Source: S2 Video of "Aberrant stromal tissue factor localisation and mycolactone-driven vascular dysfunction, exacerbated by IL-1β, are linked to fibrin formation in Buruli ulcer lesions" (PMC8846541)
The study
Buruli ulcer is a skin disease caused by Mycobacterium ulcerans and its toxin, mycolactone. The authors examine vessels in patient biopsies and test what mycolactone and inflammatory stimuli (IL-1β, LPS) do to cultured primary human endothelial cells, including their shape and the barrier they form.

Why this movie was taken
It is the solvent control in a set of five live-imaging movies (untreated, DMSO, mycolactone, IL-1β, LPS). Primary human dermal microvascular endothelial cells (HDMECs), plated overnight in a 24-well plate, were exposed to 0.02% DMSO, the solvent for mycolactone, with no toxin. Single panel, brightfield, greyscale, no fluorescent marker, taken with a zenCELL Owl microscope inside the incubator. The printed clock (red, lower right) runs from 00 min to 23 h 45 min; the caption says 30 min intervals, but the clock and about 95 frames suggest about 15 min per frame. The ruler at lower left is marked in 100 µm steps up to 600 µm.

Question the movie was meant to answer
Over about 24 h in solvent alone, what do the shape, arrangement, movement and division of the endothelial cells look like, and do they change?

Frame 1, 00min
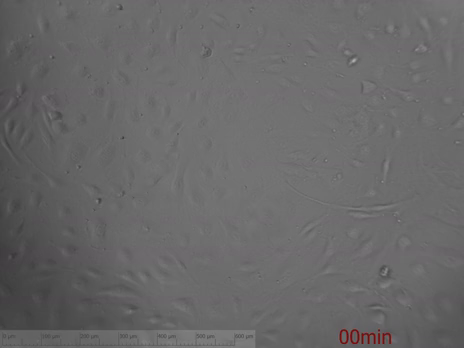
Human dermal microvascular endothelial cells normally line the skin's smallest vessels as a one-cell-thick sheet. VE-cadherin junctions hold neighbours together, integrins anchor them to matrix, and the actomyosin cytoskeleton balances spreading against contraction; barrier function depends on all three. In culture the cells crawl, exchange neighbours and divide until crowding restrains them. Mycolactone, as known from other work, blocks Sec61, so cells stop replacing many membrane and secreted proteins, including adhesion and matrix components. This well receives only the solvent, 0.02% DMSO, so it sets the baseline for shape, motility and division against which the toxin would be judged.

After overnight plating the cells are attached and well spread. Most are so thin that only the thicker region around the nucleus gives contrast, with edges fading into the background, so the layer looks largely continuous, but brightfield cannot show whether junctions are sealed. Shapes vary: many cells are broad and flat, others spindle-like and locally aligned in bundles, and one slender, curved process or cell spans roughly 300 µm. A few compact, refractile bodies could be cells rounding for mitosis, dying cells or debris; a single frame cannot distinguish these, nor reveal movement.

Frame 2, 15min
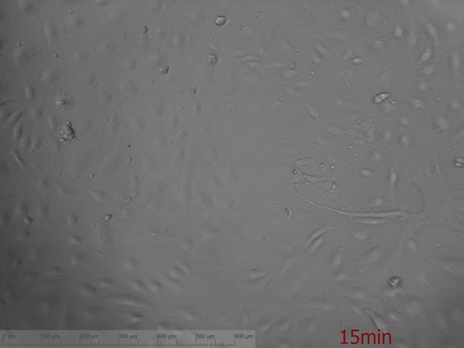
The monolayer keeps its arrangement over these 15 minutes, while a few individual cells change shape much faster than their neighbours. Most cells stay flat and in the same relative positions, including the aligned spindle-shaped groups; the shared displacement of about 25 µm is a shift of the field, not migration.

A triangular, spread cell in the upper right is probably the one that now appears as a compact, refractile oval, and other rounded bodies stand out among the flat cells. Such rapid retraction requires loosening of adhesions and a contractile actomyosin cortex. It could be mitotic rounding or the start of detachment; daughter cells or persistent shrinkage would decide. Near the left edge, two adjoining refractile bodies have become one lumpy cluster, suggesting surface blebbing, as happens in late cytokinesis as well as in death, though attached debris is possible.

The very long cell keeps its taut central span, but a curved extension is now clear at its far end, probably from protrusion or bending, although the slight focus change may also reveal it.

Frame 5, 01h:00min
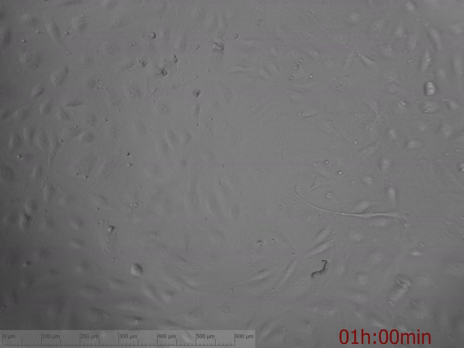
The endothelial layer stays attached and spread while individual cells probably divide within it. Near the lower right, one cell remains round and refractile through 45 min, then by 1 h has lengthened into a paired, two-part body. That order fits mitotic rounding followed by cytokinesis: actomyosin stiffens the cortex, then a contractile ring splits the cell. Daughters that flatten back down would confirm it. At lower left a cell that was flat at 45 min is round at 1 h, and at upper right a bright, two-lobed body stands where a flat cell lay, so both may be entering or completing division.

The lumpy cluster on the left is replaced within 15 minutes by two adjoining flat cells, which are still there at 1 h. Daughters that blebbed and then respread would explain this; dead material lifting off cells beneath it would look similar. The refractile oval also gives way within 15 minutes, with low cells near its place, so flattening or division is as likely as detachment. The long cell's curved extension was gone by 30 min, so I would no longer call it growth. On the left, neighbours slowly shift and change shape, consistent with crawling.

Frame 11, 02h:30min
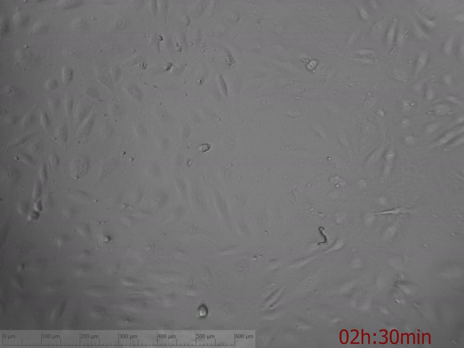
The endothelial cells keep remodelling and dividing while the layer stays attached in solvent. The very long cell loses most of its thin tail between 1 h and 1 h 15 min, shrinking from nearly 300 µm to just over 100 µm. That is too fast for ordinary crawling, so the tail's adhesions probably let go and elastic tension with actomyosin pulled it in. The shortened cell then stays anchored, changing only slowly.

The paired body at lower right loses height and spreads over the next 90 minutes, supporting division. The round cell at lower left has become two low, adjoining bodies by 1 h 15 min, and the two-lobed one at upper right is two low cells, so both probably divided. Near the upper edge an oval cell at 1 h 15 min is a doublet at 1 h 30 min and low by 1 h 45 min. Near the left edge, a thickened cell resolves into two adjoining bodies by 2 h 30 min, possibly another division.

Two granular cells right of centre contract gradually in place, which could precede mitosis or death. Spindle-shaped cells on the left have become more distinct and aligned, consistent with continued crawling and no general collapse.

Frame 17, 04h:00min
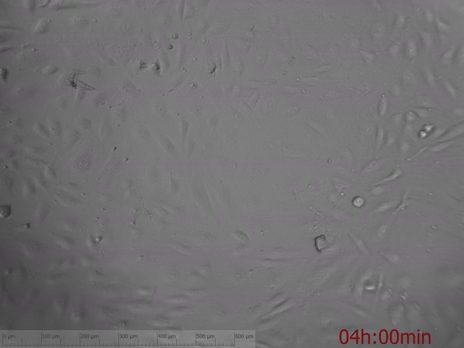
The endothelial layer is now dividing at several sites, and the cells settle back into the sheet soon afterwards. Near the lower right, one cell is round at 3 h 30 min, paired at 3 h 45 min and lower by 4 h. At the right, an elongated cell rounds at 2 h 45 min, with a band across it that may be its chromosome plate, and has become two bodies by 3 h. Rounding gives the spindle room; renewed integrin adhesion and actin protrusion then flatten the daughters. Two similar doublets, left of centre and at the bottom, each leave two low, adjoining bodies at the same place 15 minutes later, so the daughters flattened rather than floated away.

The pair near the left edge has flattened, strengthening division there. The upper granular cell flattened instead of rounding, so neither mitosis nor death is supported. The once-long cell reshapes from spindle to branched, while the left spindle group shortens and disperses, showing that its alignment was transient.

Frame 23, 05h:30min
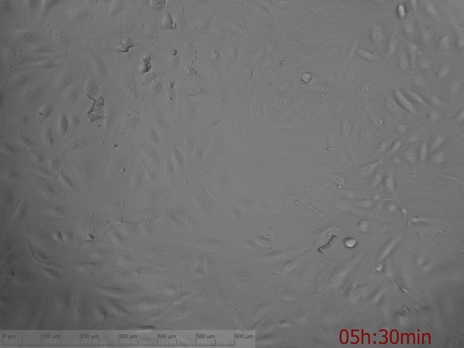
The endothelial cells are dividing quickly and at many sites in solvent, and the rounded stage lasts little longer than one or two frames. Left of centre, one cell is round at 4 h 15 min, is a doublet at 4 h 30 min, and by 4 h 45 min has become two flat cells side by side that then lengthen. A cell at lower right that was round at 4 h has divided by 4 h 15 min, and its daughters are angular and spreading at 4 h 30 min. Near the upper centre, an oval cell at 5 h is a doublet at 5 h 15 min and flat by 5 h 30 min. Similar sequences follow at left and below centre between 5 h and 5 h 30 min. Such rapid flattening probably relies on adhesions or retraction fibres kept through mitosis, plus renewed actin protrusion.

New rounded cells at lower right and upper right at 5 h 30 min may be next. The layer remains spread, with no general retraction, so crowding has not yet visibly stopped division.

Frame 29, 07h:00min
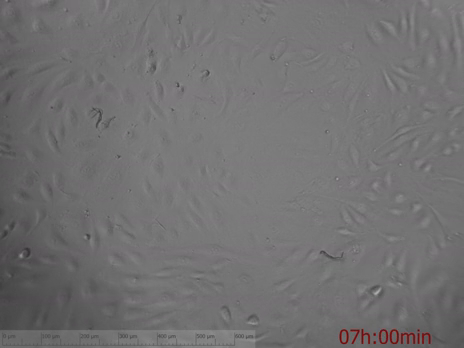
The endothelial cells keep dividing across the sheet in solvent, and the candidates from 5 h 30 min go forward. The round cell at lower right is probably replaced by two low, elongated daughters by 5 h 45 min, while its neighbour rounds up, becomes a doublet at 6 h and flattens by 6 h 15 min. The upper-right cell is two adjoining bodies at 5 h 45 min that lose height by 6 h, so it probably divided too. Near the centre another cell is round at 6 h 30 min, a doublet at 6 h 45 min and flattened by 7 h, so round-to-flat again takes about half an hour.

Mitotic rounding need not mean full detachment: a lower-right cell keeps a tapering tail at 6 h and 6 h 15 min, then appears two-part at 6 h 30 min. Such a remnant could guide respreading.

By contrast, a very broad cell at left, its nucleus visible, stays flat throughout. Near the right edge, cells have lengthened into a slender bundle, probably by crawling and aligning. New rounded cells at bottom and lower left suggest proliferation continues, without general retraction.

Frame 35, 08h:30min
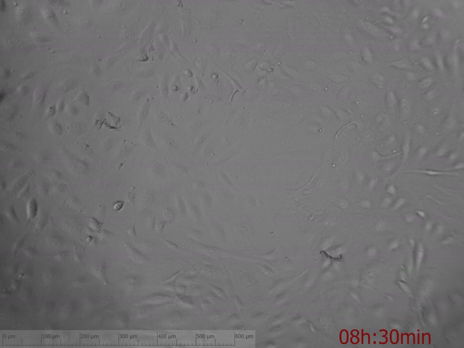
The endothelial cells continue to divide throughout the sheet, and the candidates from 7 h mostly go forward: the bottom cell is a doublet at 7 h 15 min, while the lower-left one gives low, probably paired bodies by 7 h 30 min. Near the centre, a cell is round at 7 h 30 min, a doublet at 7 h 45 min and two flat cells by 8 h. At upper right, two doublets at 7 h 45 min flatten just as fast.

At lower left, a rounded cell trails a tapered tail at 7 h 45 min, becomes two lobes above a beaded strand at 8 h, then spreads near the same spot. This strengthens the idea that retained attachments guide respreading, though the beads could be blebs or adhering debris.

Its neighbour rounds at 8 h yet is angular at 8 h 15 min without a clear doublet, so not every rounding proves division. The layer remains spread; a thickened, tailed cell at the left edge may round next.

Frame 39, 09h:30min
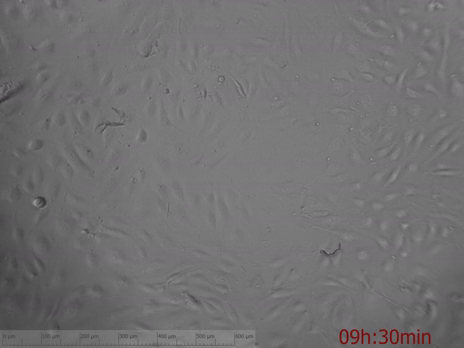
The endothelial cells keep dividing in solvent, but they do not all enter rounding at the same pace. The tailed cell at the left edge goes forward slowly: it shortens from spindle to oval by 8 h 45 min, is faceted at 9 h 15 min and nearly spherical at 9 h 30 min. Such stepwise retraction suggests that adhesions release gradually while cortical actomyosin tightens. The line across it could be a chromosome plate or an early cleavage furrow, so division is likely but unproven.

Other cells are faster. At upper right, one is round at 8 h 45 min, a doublet at 9 h and flattened by 9 h 15 min; a lower-right cell follows 15 minutes later. At upper left, a round cell gives low, adjoining bodies by 9 h that then spread.

The refractile oval cell at lower left instead becomes low and angular by 8 h 45 min without a clear doublet, so I would not count it. Two compact cells at left may round next; the sheet stays spread.

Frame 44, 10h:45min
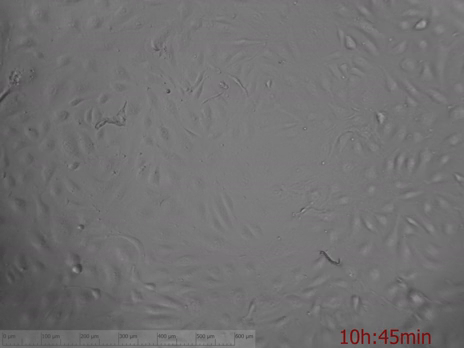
The endothelial cells complete a cluster of divisions on the left, settling the open cases from 9 h 30 min. The slowly retracting tailed cell is a doublet at 9 h 45 min and by 10 h two elongated cells lie side by side, so its line was probably a chromosome plate or early furrow. Slow entry was thus followed by fast cytokinesis and respreading. Both compact cells at left are also doublets at 9 h 45 min and flatten within 15 minutes. At upper right, a cell is round at 10 h 15 min, paired at 10 h 30 min and low by 10 h 45 min.

At lower left, a sphere at 10 h 30 min becomes a smaller round body beside a lower one, perhaps daughters spreading unequally. Nearby, another cell lengthens over 45 minutes into a thin arc around a flat neighbour, probably by actin-driven protrusion along available space. The layer remains spread, and an oval cell at upper right may divide next.

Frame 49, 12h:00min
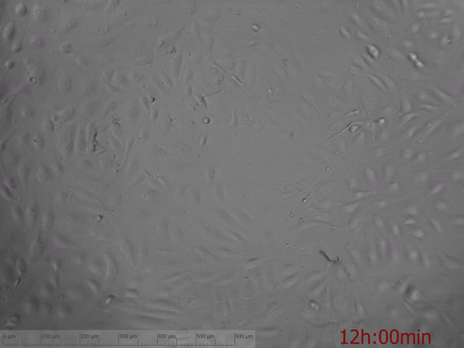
The endothelial cells keep dividing on the same fast schedule. At upper left and left of centre, two cells, both round at 11 h, are doublets at 11 h 15 min and have flattened into the sheet by 11 h 30 min. Their division axes differ, consistent with spindles orienting locally. At upper right, a teardrop-shaped cell is a doublet at 11 h, while another is thickened at 11 h 45 min and two-lobed at 12 h. The oval candidate I noted there shows no clear division.

On the left, a thin, crumpled strand folds and re-extends among the flat cells. It first appeared whole within one 15-minute step, at 3 h, so it is probably settled debris now tugged by crawling neighbours. Near the left edge, a granule-packed cell that had crept in from outside the field flattens: its granules thin out, one vesicle-like body remains, and a tail trails behind. That looks like a stressed or debris-laden cell respreading, not loose debris dispersing.

Right of centre, a curved cell straightens into a slender spindle, probably by crawling and tension. The sheet stays spread. Of two new spheres near the upper centre, one was a thickened sliver at 11 h 45 min, so it probably rounded up in place.

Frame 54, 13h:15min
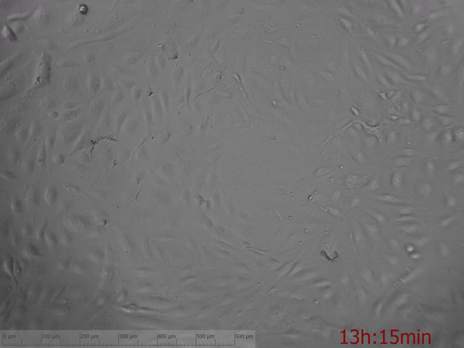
The endothelial cells keep dividing in solvent at about the same pace, with no visible slowing at mid-course. At upper right, the two-lobed cell from 12 h is low by 12 h 15 min. A bottom doublet at 12 h 15 min and another right of the upper centre at 12 h 30 min each flatten within one frame. At the right edge, an oval cell swells by 13 h and becomes two adjoining bodies by 13 h 15 min, probably cytokinesis; a new doublet stands at lower right. Just below centre, a sphere at 13 h has become low and two-part.

Rounding does not always mean division. The upper-centre sphere stays round until 12 h 30 min, and a thin, branched cell occupies its place by 12 h 45 min. At lower left, a rounded cell turns angular, then lengthens along its neighbours without a clear doublet. Below centre, an aligned flat cell thickens by 12 h 45 min into a spindle about 150 µm long and is replaced by low bodies in the same line at 13 h 15 min, so it contracted in place, perhaps dividing without full rounding.

The crumpled strand bunches, then opens into branches. At upper left, the granular, tailed cell that had flattened by 12 h thickens again and could be retracting before mitosis or death. The sheet otherwise stays spread.

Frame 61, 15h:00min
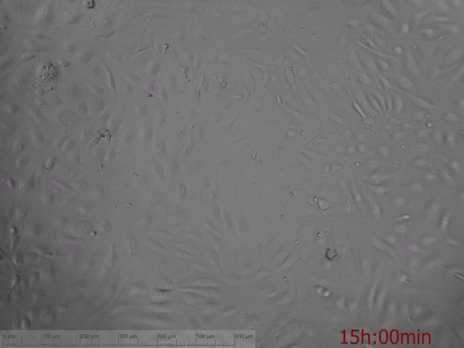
One endothelial cell is probably dying while its neighbours keep dividing. The thickened, granular cell at upper left draws in its body by 13 h 45 min, turns lumpy by 14 h 30 min and is a cluster of small granules about 50 µm across at 15 h. No doublet appears, and this gradual break-up fits apoptotic blebbing, in which caspases typically free actomyosin to pinch the cell apart, so death is now likelier than mitosis. The cells around it remain spread.

On the left, an oval cell thickens at 13 h 30 min, is two angular bodies at 13 h 45 min and low by 14 h, again a fast division. The lower-right doublet flattens within one frame; a new one stands near the bottom at 15 h.

At upper right, spindle cells line up into a parallel row by 14 h 45 min, probably by crawling and mutual alignment, while the branched strand nearby disappears. At lower left, cells gather into a star-like group with rounded bodies from 14 h: local contraction, death or attached debris are all possible.

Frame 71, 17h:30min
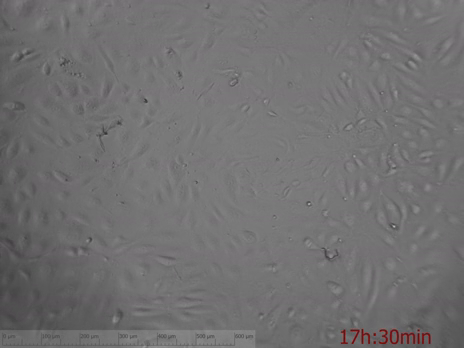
The dying cell at upper left is now being cleared from an endothelial sheet that stays closed around it. Its granular cluster widens slightly by 15 h 45 min, splits into a clump and a row of granules by 16 h 45 min, and by 17 h 30 min is a smaller clump with a thin, drawn-out row. This strengthens death over mitosis. The lost fragments could have been engulfed by neighbours or washed loose; brightfield cannot tell. No gap opens where it lay, so neighbours probably spread beneath it.

Division continues. On the left, a two-part cell at 15 h 30 min is flat by 15 h 45 min, and the bottom doublet has flattened too. At right, two cells are round at 15 h 45 min; by 16 h one is a doublet and the larger is already two low, adjoining bodies. At lower left, a sphere at 17 h 15 min is two low bodies at 17 h 30 min. New paired bodies at upper left and the left edge are candidates.

The parallel spindles at upper right shorten and broaden, so that alignment was transient. The star-like group at lower left persists until about 16 h 45 min and has then gone, which argues against lasting contraction there.

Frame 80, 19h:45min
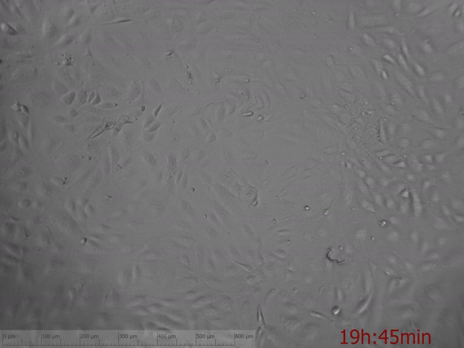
The endothelial cells are still dividing at 19 h 45 min, with no visible delay in respreading. Beside the branched strand on the left, a cell is swollen at 19 h, two-lobed at 19 h 30 min and a pair of tapered, spreading cells by 19 h 45 min. A left-edge doublet at 19 h 30 min is already angular and lower. At right, two thickened cells carry cross-bands at 18 h 15 min and have sunk into the sheet by 18 h 30 min; the bands could be chromosome plates or furrows. Near the bottom, an angular cell with a short tail at 19 h draws in to become the sphere seen from 19 h 30 min, a possible mitosis.

The dead cell's remains at upper left keep shrinking: the row of granules has nearly gone by 18 h 30 min, while the clump stays beside a thin-edged living cell and is a compact knot with a few granules at 19 h 45 min. Neighbours probably drag or engulf such material as they crawl, but brightfield cannot tell these apart. Nearby, several compact cells form a closely packed row by 19 h and keep it, perhaps local crowding. The sheet shows no general retraction, though brightfield cannot establish junctional sealing.

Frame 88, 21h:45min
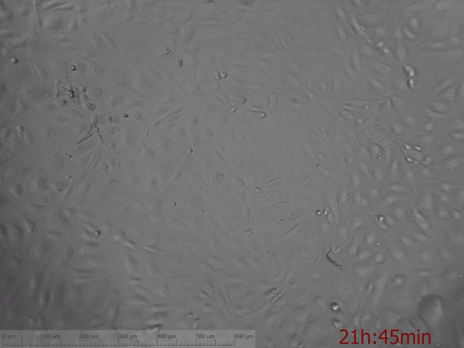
The endothelial cells are still dividing late in the solvent course, and two cells now show the sequence clearly. At lower right, both carry a cross-band at 20 h 45 min, probably the metaphase chromosome plate, and each is a pair by 21 h. The bodies lie on opposite sides of the former band, as expected when the spindle pulls chromatids apart at right angles to the plate. By 21 h 30 min these daughters have flattened. At the right edge, an oval cell at 20 h 45 min is two elongated cells by 21 h, and a thickened, banded cell at upper right is two-lobed at 21 h 45 min. Also at right, several small, compact bodies around a granular patch have stayed refractile since about 20 h 30 min; that is too long for the usual division, so retracted cells or fragments fit better.

The sphere near the bottom stays round for over two hours, so ordinary mitosis is unlikely. Because it drew in from an attached cell, mitotic arrest or death fits better than debris.

At upper left, the packed row breaks up: one end darkens and becomes lumpy by 20 h 45 min, then granular by 21 h 30 min, probably a second death. Cells nearby stay spread, so the loss remains local.

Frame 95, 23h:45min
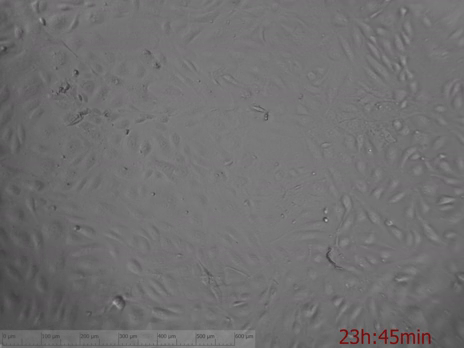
The endothelial cells end the solvent course still attached, crawling and dividing. At lower right, an oval, thickened cell at 22 h is a doublet at 22 h 15 min and low by 22 h 30 min, as fast as in the first hours. At the right edge, another is swollen at 22 h 30 min, a doublet at 22 h 45 min and lower by 23 h. Above the curled strand, a thickened cell probably gives the two slender bodies lying side by side at 23 h 15 min, which then separate or elongate. Of the small, compact bodies at right, two remain refractile at 22 h 45 min before losing contrast, so they were probably not ordinary daughters.

The sphere near the bottom stays round until 22 h 15 min, turns lumpy at 22 h 30 min, is a raised, triangular body at 23 h, and low bodies lie there at the end. Delayed mitotic exit is therefore possible, though death with neighbours closing over would look similar.

At upper right, spindle cells align again. The granular remains of the second dead cell persist at upper left without a visible gap. A refractile cell at lower left is unresolved when recording stops. Over 24 h, division and reshaping continue with only scattered probable death and no general retraction; junctional sealing remains untested here.

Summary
Dermal microvascular endothelial cells hold a thin sheet by balancing integrin adhesion, cell–cell junctions and actomyosin tension. In solvent they stayed attached for 23 h 45 min while continually rearranging. Cells lengthened, shortened and exchanged neighbours. One cell spanning nearly 300 µm retracted its tail between 1 h and 1 h 15 min, and the parallel spindles seen by 14 h 45 min had shortened by 17 h 30 min.

Division recurred throughout. In the clearest cases a cell rounded, became a doublet in the next frame and flattened in the one after (4 h 15 min to 4 h 45 min; 22 h to 22 h 30 min). At 20 h 45 min, probable metaphase plates preceded pairs at 21 h. Daughters rejoined the sheet so quickly that division left no lasting disruption.

Death was probably rare and local. One granule-packed cell crept in at the left edge, flattened by 12 h, retracted again from 13 h 15 min and had broken into granules by 15 h; a second cell became granular by 21 h 30 min. Neighbours stayed spread around both.

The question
The movie answers the shape, movement and division question largely, so partly overall. The cells are broad and flat or spindle-shaped, with local, temporary alignment; they crawl and divide from the first hours to the last. Individual cells change constantly, but the layer shows no general rounding, retraction or detachment (compare 0, 9 h 30 min, 15 h and 23 h 45 min). Division timing shows no obvious slowing (4 h 15 min–4 h 45 min against 22 h–22 h 30 min). A crude count of transient refractile bodies, which also catches moving cells and debris, stays between 74 and 95 per roughly 3.5 h from 4 h 30 min onward. Cells look more numerous at right by the end, but flat cells are too faint for a reliable count. The untreated movie also keeps a spread sheet, while the mycolactone movie shows widespread thinning and retraction by its end. In related work on these cells, coverage rose in control conditions and about 5% of cells were detached (PMC11801798). Brightfield cannot show junctional sealing, and one solvent well cannot prove DMSO harmless.

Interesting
1. Some rounding cells keep tapered tails (6 h–6 h 15 min; 7 h 45 min–8 h) and spread nearby within about 30 minutes. In other cultured cells, retraction fibres guide daughters back into the mother's footprint (PMC7614879), and retained adhesions may do so here. I am confident of the fast respreading, moderately of its cause. Image LifeAct, active β1 integrin and VE-cadherin through mitosis, and sever tails by laser.

2. A tailed cell near the bottom rounds by 19 h 30 min and stays round to 22 h 15 min, turns lumpy, is raised and triangular at 23 h, and low bodies lie there at the end. This could be delayed mitotic exit, or a death covered by neighbours; rounding in place makes floating debris unlikely. Confidence is low. Track H2B and a death reporter at 2–5 minute intervals.

3. The first dead cell's granules shrink from a cluster about 55 µm across at 15 h to a compact knot by 19 h 45 min, without a visible gap; the granules seen at upper left at the end come mainly from the second death. Neighbours may close the site before removing the remains. I am fairly sure of the order, less of the mechanism. Combine annexin V, a caspase reporter and labelled junctions, and test engulfment with a pH-sensitive dye.

